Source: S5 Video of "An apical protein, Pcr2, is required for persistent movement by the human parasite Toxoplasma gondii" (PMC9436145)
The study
The authors characterise Pcr2 by comparing parasites with and without it during the lytic cycle (invasion, replication, egress) and in a motility assay away from host cells.

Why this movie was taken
It belongs to the 3-D motility assay, in which extracellular parasites are placed in 50% Matrigel, a gel that approximates the extracellular matrix of mammalian tissue. All parasites here are wild-type (the parental line RHΔhxΔku80). Imaging is label-free differential interference contrast (DIC), greyscale with no fluorescent marker, at 37°C with a 60X silicone immersion lens. DIC was chosen to avoid UV exposure and to let parasite shape be seen. The layout is a 2 x 2 grid of four separate examples, with no panel labels or printed clock; several parasites can share a panel. Each frame is a focus-stacked projection of a 3-D stack (41 sections, 1 µm apart in the general method). Frames are 1.6 s apart, played at 4 frames/s. Scale bar 5 µm (bottom-left panel).

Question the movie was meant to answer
How do wild-type parasites move through a 3-D gel without host cells, and does their body shape change, and if so how, as they move?

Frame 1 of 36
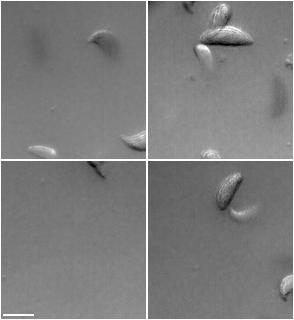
These are extracellular *Toxoplasma* tachyzoites, the crescent-shaped invasive stage, suspended in a gel that stands in for tissue matrix. Each cell is polarised: a tapered apical end carries the conoid and secretory organelles, and 22 cortical microtubules spiral back beneath an alveolar pellicle, giving the body its stiff, curved form. From other work, the parasite has no motile cilium or crawling protrusions. It glides when apically secreted adhesins grip the surroundings and actin and myosin, working between plasma membrane and inner membrane complex, drive them rearward. In 3-D gels, this typically produces corkscrew-like paths. The movie asks how wild-type cells do this without a host cell, and whether the body deforms along the way, which will serve as the reference for parasites lacking Pcr2.

The parasites now show the intact, elongated shape expected of this stage; one lying lengthwise in the upper-right panel is roughly 8 µm long. They point in different directions and appear more or less curved, though tilt alone could explain much of that variation, and faint cells probably lie near the limits of the imaged depth. The fine surface lines may be focus-stacking contours, so I would not read them as microtubules. One frame cannot show which cells are gliding; the lower-left panel holds only a cell's tip at its edge.

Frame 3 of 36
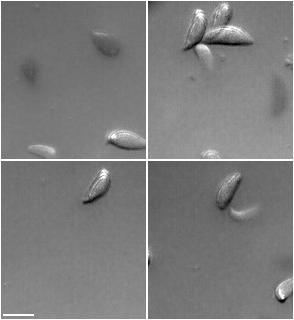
Several parasites are now gliding with the tapered, presumably apical, end leading, while neighbours beside them stay put, so gel drift cannot explain the movement. In the lower-left panel a cell enters and its tip travels about 4 µm in the first 1.6 s, then only about 1 µm in the next. The newcomer in the upper-right panel keeps going, covering roughly 4 µm in its second interval. The parasite at the edge of the upper-left panel advances about 2 µm, then almost stops. This suggests uneven traction, perhaps from adhesins gripping and releasing the gel while actomyosin pulls.

The moving cells also change outline. The lower-left parasite's tip swings to the opposite side as it enters, then its crescent appears straighter. Rolling of a fixed, curved body, as in corkscrew gliding, could produce this, but true bending is possible too; 1.6 s sampling cannot yet separate them. Most motionless neighbours keep their form, but the comma-shaped parasite near the top of the upper-left panel swings its tapered end while its body gains little ground, so a parasite can roll or reshape without much progress.

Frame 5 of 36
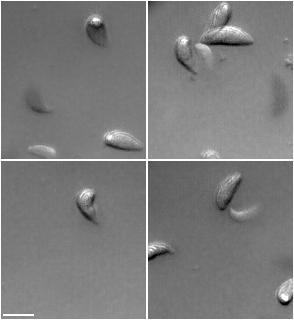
The gliding parasites are now turning sharply, and their bodies curl into hooks as they do. In both the lower-left panel and the upper-right cluster, a parasite advances while its tip swings from one side to the other; at mid-turn the tip looks short and tucked, as if passing through depth. This supports corkscrew gliding, but the lower-left cell then forms a notched C, its rear still lying along the old heading. Rolling a rigid crescent explains that less easily, so true bending probably contributes, perhaps as the pellicle follows a curved track gripped by adhesins. Projection overlap could still create the notch.

At the left of the upper-left panel, another parasite advances and shows a curved tip. A newcomer in the lower-right panel extends about 2.5 µm, then under 2 µm. Its panel-mates barely move. The parasite near the lower-right corner of the upper-left panel has almost stopped. Its leading end was tapered as it entered and now looks blunt, most simply because the tip points through depth, so it need not break the tapered-end-first pattern. Above it, the comma-shaped cell shortens behind a rounded end, probably as it tilts.

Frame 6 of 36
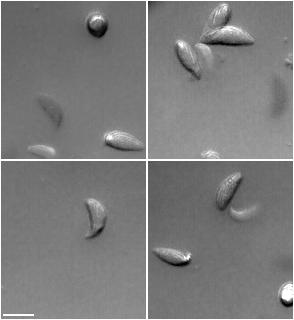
The gliding parasites are rolling as they advance. In the lower-left panel the tip travels about 3 µm while the concave side switches from one flank to the other, and the faint mover in the upper-left panel makes a similar flip over a comparable distance. Corkscrew gliding of a curved cell predicts this roughly half-turn. The lower-left cell's notched C has also become a smooth crescent, so any bend there was brief, probably relaxing elastically through the pellicle and its microtubules; overlap during the roll remains an alternative.

In the lower-right panel the newcomer glides fully into view, its front advancing nearly 3 µm. That end now looks blunt and upturned, perhaps because its tip is starting a turn through depth. The hooked parasite beside the upper-right cluster straightens but gains only about 1 µm, so reshaping and progress are not strictly matched. The comma-shaped cell at the top of the upper-left panel now looks round, most simply because it has tilted end-on rather than contracted.

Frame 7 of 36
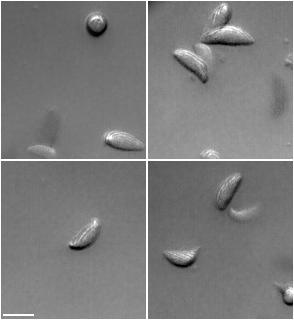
The gliding parasites keep driving forward along curved tracks, and their bodies swing into line behind the leading tip. In the lower-left panel both ends of the cell advance about 3 µm while its axis turns by roughly 45°. The concave side stays on the inside of the turn, and the rear moves into space the mid-body has just left. That fits a cell following its own curved path, with actomyosin pulling along the whole body, more than one pivoting in place.

In the lower-right panel, the blunt front end has become a pointed, upturned tip on a half-moon body that gained about 2 µm. This supports the earlier guess that the tip was turning through depth. The parasite beside the upper-right cluster reorients and bends its tip but advances only about 1 µm.

The faint mover in the upper-left panel blurs as it advances, probably leaving the imaged depth. A thin projection now extends from the rounded cell at the lower-right panel's edge, perhaps a tip tilting into view; it looks too long to be the conoid alone.

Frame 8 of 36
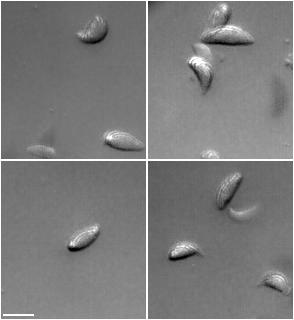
The gliding parasites are rolling about their long axes, some with little forward progress. The half-moon parasite in the lower-right panel switches its convex side from one flank to the other, and its pointed front swings across, while it gains only about 1 µm. A curved body making a half-turn explains this more simply than bending in place. The lower-left cell barely advances as its crescent becomes a nearly straight oval, as a partial roll would produce, so rotation and net travel may be loosely coupled within 1.6 s.

The parasite beside the upper-right cluster now advances about 2 µm, curving into a crescent with its pointed end ahead; here bending and rolling remain inseparable. The round cell in the upper-left panel tips over to show a curved, tapered body, supporting the end-on reading. The projection at the lower-right edge was probably a tapered tip, since a domed parasite now glides in about 2.5 µm behind it. Adjacent parasites stay put, so the gel is not carrying them.

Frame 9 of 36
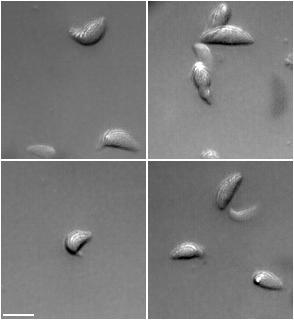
The gliding parasites are now bending and narrowing, as well as rolling. Beside the upper-right cluster, the parasite drives its pointed front about 2 µm onward while its crescent becomes a broad rear joined to a slimmer front by a waist, about 1 µm behind where its tip was 1.6 s earlier. Rolling a rigid crescent would not make that outline. In other work in Matrigel and fibrin, gliding tachyzoites constrict at a ring that forms at the apical end and stays fixed in the matrix; in fibrin they pull the matrix inward there (PMC9839348). Such a ring is the most likely reading here, though a twisted body overlapping itself in projection could mimic it.

In the lower-left panel, the front hooks back as the rear follows by about 1.5 µm, folding the near-straight oval into a tight C. This recurrence favours active turning with true bending over chance overlap.

The slow mover in the upper-left panel reveals a thin, downturned tip at its leading end. The domed parasite in the lower-right panel rolls into an oval, gaining about 1 µm.

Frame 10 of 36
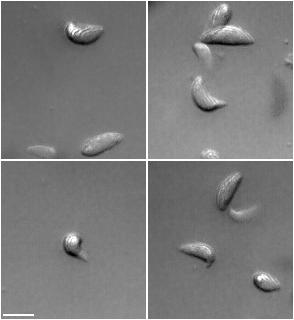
The gliding parasites surge forward here, and their tapered ends lead the body into tight turns. Beside the upper-right cluster, the front advances about 3 µm and the rear about 2.5 µm as the waisted body opens into a crescent. The narrowed tail end now lies about where the waist was, with the full width of the cell beyond it, as expected if the body slid through a ring fixed in the gel. No sharp neck remains, so a transient twist or overlap is still possible; other work records passages through such a constriction in as little as 1.6 s (PMC9839348).

In the lower-left panel, the thin tip extends about 1.5 µm while the opposite end is drawn into a rounded coil, probably partly tilted through depth. That fits a flexible body following its tip around a tight helical turn. The half-moon parasite in the lower-right panel advances about 2 µm at its rear, and its slender front hooks sharply sideways, suggesting local apical bending beyond rigid rolling.

The formerly slow mover in the upper-left panel gains 2 to 3 µm as its dome becomes a nearly straight oval, consistent with rolling during a burst of traction. Stationary neighbours again argue against gel drift.

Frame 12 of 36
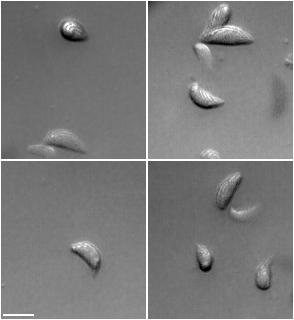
The gliding parasites advance as they roll, and the formerly slow mover in the upper-left panel shows this best. Both its ends travel about 3.5 µm, then 2.5 µm, in successive 1.6 s intervals, while its near-straight oval becomes a crescent bulging to one side, then to the other. The body keeps its length through this, as expected for a curved cell turning about half a revolution in corkscrew gliding; its fainter outline suggests a change of depth.

In the lower-left panel, the coil stays put behind a narrow front for one interval, then opens into a crescent as the tip advances about 2.5 µm. Traction or gel resistance probably delays the rear.

The hooked parasite in the lower-right panel brings its rear up about 3 µm while its front scarcely shifts, so the body is probably following its tip into depth. Its edge neighbour pivots with little travel, and the curved parasite beside the upper-right cluster nearly stalls, showing that reshaping does not guarantee progress.

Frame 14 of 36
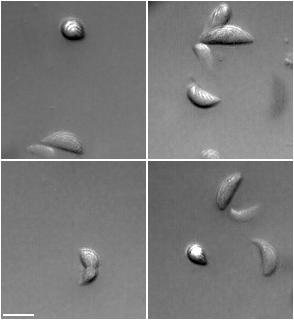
The gliding parasite in the lower-left panel appears to squeeze through a narrow ring that stays almost fixed in the gel. Its front tip advances about 1.5 µm, then 1.2 µm, while the waist shifts by only about 0.5 µm in the second interval. The waist therefore passes from just behind the tip to near mid-body, with a fuller front opening beyond it. This strengthens constriction as a real shape change. The movie alone does not show whether the parasite pulls the gel inward or the gel resists, but in fibrin the matrix is drawn in at such rings, which argues for a ring of adhesion and actomyosin traction over a tight pore (PMC9839348). A twist overlapping in projection remains possible, since the tip is also turning.

In the lower-right panel, a teardrop-shaped parasite extends its slender front by 2 µm or more per interval, its rear following more slowly as the body opens into a crescent. The hooked cell becomes compact, probably tilting end-on, which would hide travel through depth. The movers in the upper panels nearly stall.

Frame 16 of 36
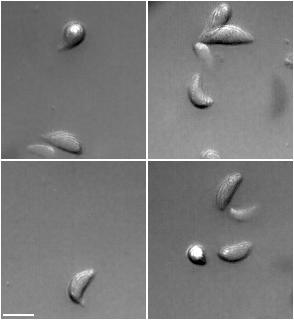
The gliding parasites move through narrow points that stay put in the gel, and the lower-right panel shows a whole passage. A waist forms between the parasite's slender front and broad rear, within about 1.5 µm of where its tip was 1.6 s earlier; one interval later the rear lies near that spot and the body is a smooth oval ahead of it. The front advances about 2.5 µm, then 3 µm, while the rear lags and then catches up. The lower-left parasite likewise brings its rear to about where its waist was. Two such passages make accidental overlap less likely, strengthening true constriction. They match the stationary, parasite-made constrictions known from other work (PMC9839348), though nothing here reports force on the gel. Each body regains its width immediately, suggesting an elastic pellicle.

The lower-left tip then hooks sideways as its oval becomes a crescent, consistent with rolling. In the upper-right panel, the paused half-moon folds into an L with little travel. The rounded upper-left cell shows a thin tip, probably its apical end tilting into view.

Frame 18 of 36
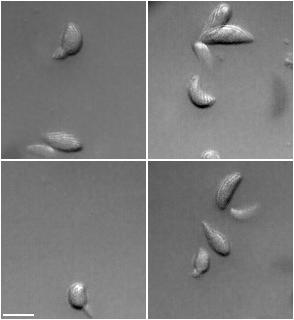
The gliding parasites push a narrow front ahead of a broad body, and this now appears in several cells at once. In the upper-left panel the rounded cell's tip advances about 2 µm and swells beyond a neck, which lies near where the tip emerged earlier. The lower-left cell curls into a tighter C, then becomes a compact oval behind a thin projection about 2 µm long, far longer than a protruded conoid. Its apical end probably threads a tight point before the body follows, though tilt may hide some of its length.

The compact lower-right cell sends out a thin tip, then shows a necked oval, supporting the end-on reading. Its neighbour bends into a crescent and then a teardrop as its front steers sharply aside, advancing about 2 µm, then 3.5 µm, with the rear following.

The lower upper-left cell rolls from crescent to oval almost in place, and the L-shaped upper-right cell stalls, so rotation and bending still do not guarantee travel.

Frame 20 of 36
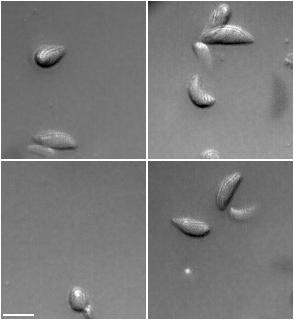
The gliding parasites complete more narrow passages, with the rear catching up after the front has gone through. In the upper-left panel the front leads by about 2 µm as the necked cell becomes a crescent. The rear then closes in by about 3 µm, ending tapered near where the neck had been. This repeat of the lower-right passage supports true constriction, though not whether a traction ring or a tight pore causes it. The leading end now looks blunt, probably because the tip is turning through depth.

In the lower-right panel, the teardrop-shaped parasite kinks almost at a right angle, then straightens on the new heading. Its front gains about 2 µm, then 3 µm, and its rear is drawn to near the bend. A rigid crescent could not do this by rolling, so the pellicle probably bends and recoils. Its neighbour shrinks to a small spot, most likely as it leaves the imaged depth end-on.

The lower-left cell's thin projection thickens as the oval creeps behind it. The upper-right cells stay still.

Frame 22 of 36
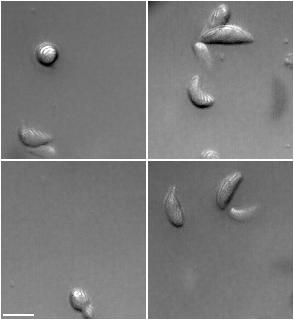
The gliding parasites steer with the apical tip first and let the body follow. In the lower-right panel, the parasite bends its tapered front sideways as it advances about 2.5 µm, making a crescent. The front then gains about 3 µm while the rear swings in by nearly 4 µm, ending near the bend. The body is now almost perpendicular to its earlier heading. This second sharp turn, again with the rear drawn through the bend, fits actomyosin traction pulling a flexible pellicle along a track the tip sets, though rolling may contribute.

The lower upper-left parasite surges, its rear advancing about 4 µm as a thin tip hooks sideways, then nearly stalls. Above it, the cell becomes circular as its tapered rear is drawn in, supporting a turn through depth.

The small lower-right spot fades, consistent with a parasite leaving the imaged depth. The lower-left projection fills beyond a neck that barely shifts, consistent with slow threading. The upper-right cells remain still.

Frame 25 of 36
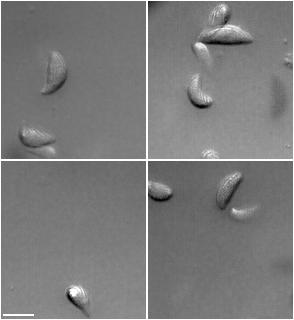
The gliding parasites take different paths here: one makes another sharp turn, one swings round out of depth, and one backs off from its narrow point. In the lower-right panel, the tapered tip hooks sideways, the body arches behind it, and the rear then closes on the bend as an oval leaving view. This third tip-first turn strengthens the case for a flexible pellicle drawn along a track the tip sets.

The round upper-left cell opens within 1.6 s into a half-moon about 7 µm long, then nearly stalls. One end remains near the old round profile, confirming an end-on cell tilting back into the plane, not a contracted one.

The lower-left cell loses the bulge beyond its neck within 1.6 s and becomes a teardrop with a thin tip, while its broad part retreats about 0.7 µm. The front had passed only partway through the constriction, so it probably slipped back as traction failed, though tilt could hide it. Most upper-right cells stay still, while the L-shaped one begins to open very slowly.

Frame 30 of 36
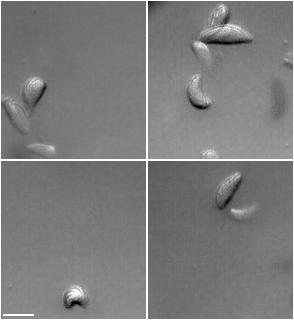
The gliding parasites alternate long stalls with bursts, and a burst follows the direction the tip already set. The lower parasite in the upper-left panel holds still for three intervals with its thin tip hooked sideways. It swings round along that hook within 1.6 s, then drives its front about 3 µm onward in the next interval, its rear following. The parasite it overlapped stays put, so local traction, not gel movement, probably powers the burst.

Its upper neighbour draws its rear in by more than 3 µm and turns, then pushes a thin tip out by 1 µm or less per interval from a body that scarcely moves, ending as a teardrop. This again looks like a narrow front probing or emerging through a constriction, with tilt a remaining alternative.

The lower-left parasite loses its thin tip and folds into a tight, notched C without travelling. That fits a passage abandoned there, probably with true bending, though a tilted crescent could resemble it. The edge parasite in the lower-right panel glides out of view. In the upper-right panel the L-shaped cell opens slowly into a C without travelling; its neighbours remain still.

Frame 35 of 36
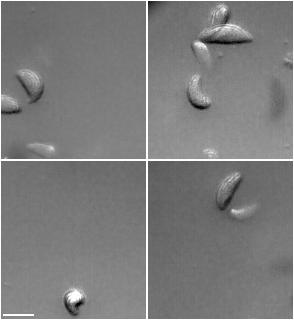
The gliding parasites mostly turn in place here, and another thin tip fails to lead its cell through. The teardrop-shaped parasite in the upper-left panel keeps its tip out for about three intervals. Within 1.6 s it then becomes a half-moon, its tip withdrawing about 2.5 µm while the opposite end swings round and shifts nearly 3 µm the other way. The withdrawn end was the one that led this cell's earlier turns, so the front probably lost its grip and recoiled, much as in the lower-left cell, though a change of tilt could contribute. Its neighbour draws its rear in by about 2 µm along its new heading, then creeps partly out of view.

The lower-left parasite stays curled while its notch rotates by roughly 45° and one arm lengthens by about 1 µm. It may be sliding around its own tight curve, or rolling. Parasites in both right-hand panels stay essentially still, so stalls remain common even in wild-type cells.

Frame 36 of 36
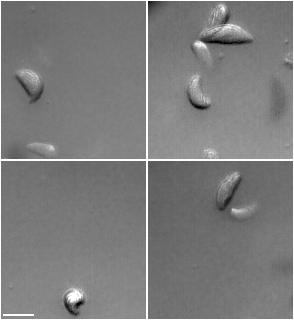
One parasite ends the movie with a burst of gliding while the others remain stalled. In the upper-left panel, the cell that had been creeping out of view disappears completely within 1.6 s. It did not dive: a wider recording of the same field (S6 Video) shows it just beyond the edge, its front about 2 µm farther on and its rear drawn in by about 4 µm, roughly 1.4 and 2.5 µm/s. The half-moon beside it stays within a few tenths of a micrometre of its position, so traction was probably local to the departing cell, with actomyosin pulling on gel-bound adhesins.

The lower-left parasite keeps its tight, notched C with almost no travel, so the bend can outlast a burst; whether the gel or active traction holds it is unclear. The right-hand panels are unchanged.

Overall, these wild-type cells show intermittent, tip-steered gliding with rolling, sharp bending and probable constriction at points fixed in the gel, but reshaping alone does not guarantee progress.

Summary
*Toxoplasma* tachyzoites glide without cilia or crawling protrusions. From other work, actomyosin beneath the plasma membrane pulls adhesins gripping the surroundings rearward, while microtubules and pellicle maintain the curved body. Over about 56 s, some wild-type parasites moved through the gel in bursts while neighbours stayed put, ruling out bulk drift. Early movers advanced up to about 4 µm per 1.6 s interval (0–3 s), then hooked, rolled and switched their concave side (6–11 s). From about 13 s, and mostly between 19 and 30 s, several showed waists that stayed nearly fixed in the gel as the body moved past. From 29 to 38 s, one parasite made repeated sharp turns, its tip leading and rear closing on each bend. Movement was not always productive: the lower-left cell got only partway through its constriction, slipped back by about 38 s, and ended tightly curled. Other cells stalled or turned in place, and one left view in a final burst. Adhesion, motor force and gel resistance probably set this rhythm together.

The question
Partly answered. Wild-type parasites move intermittently without host cells, usually with a tapered end leading along curved, turning paths. Flank switching in frames 6, 8 and 12 supports corkscrew-like rolling. Their outlines change greatly: hooks and notched Cs (5, 9, 36), waists (9, 14, 15, 18) and near-right-angle kinks (19–22). The waist passages and kinks are hard to explain by rotating a rigid crescent, so real bending and probably constriction occur. Round profiles that reopen (7–8, 22–25) are best read as tilting. Projection and 1.6 s sampling leave twist, overlap and handedness unresolved here, although other work reports left-handed corkscrew paths in Matrigel (PMC3906025). Four chosen examples cannot give frequencies. Reshaping often accompanies movement but does not guarantee it.

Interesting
1. The body passes through a waist that stays nearly fixed in the gel (frames 9–10, 13–16, 18–20). I am moderately sure of the constriction. Nothing here reports force, but other work in Matrigel and fibrin found such stationary constrictions in wild-type cells, with the fibrin pulled inward, favouring an adhesive traction ring over a tight pore (PMC9839348). The same labelled-matrix imaging, fast and with a membrane marker, would show whether the ring holds, slips or is missing when a passage reverses, as in the lower-left cell.

2. Bending can persist without travel: the upper-right L-shaped cell stays bent from frame 16 to 36, opening only slowly into a C, and the lower-left cell ends curled. In the wider S6 Video the upper-right cell is still bent in place about 38 s later. The stall is clear, its cause uncertain. Gel confinement or continuing traction could hold the bend. Acute actin disruption or local gel ablation, watching for recoil, would separate these.

3. Many parasites never move beside active ones. This is usual: about half of wild-type parasites were counted as moving in a Matrigel assay (PMC3906025). Stillness need not mean damage. In S6 Video the upright cell at the top of the upper-right cluster stays put for more than 200 s, then glides off about 18 s after this clip ends. A calcium reporter with a viability dye would show whether a signal precedes such a start, and which still cells remain able to move.

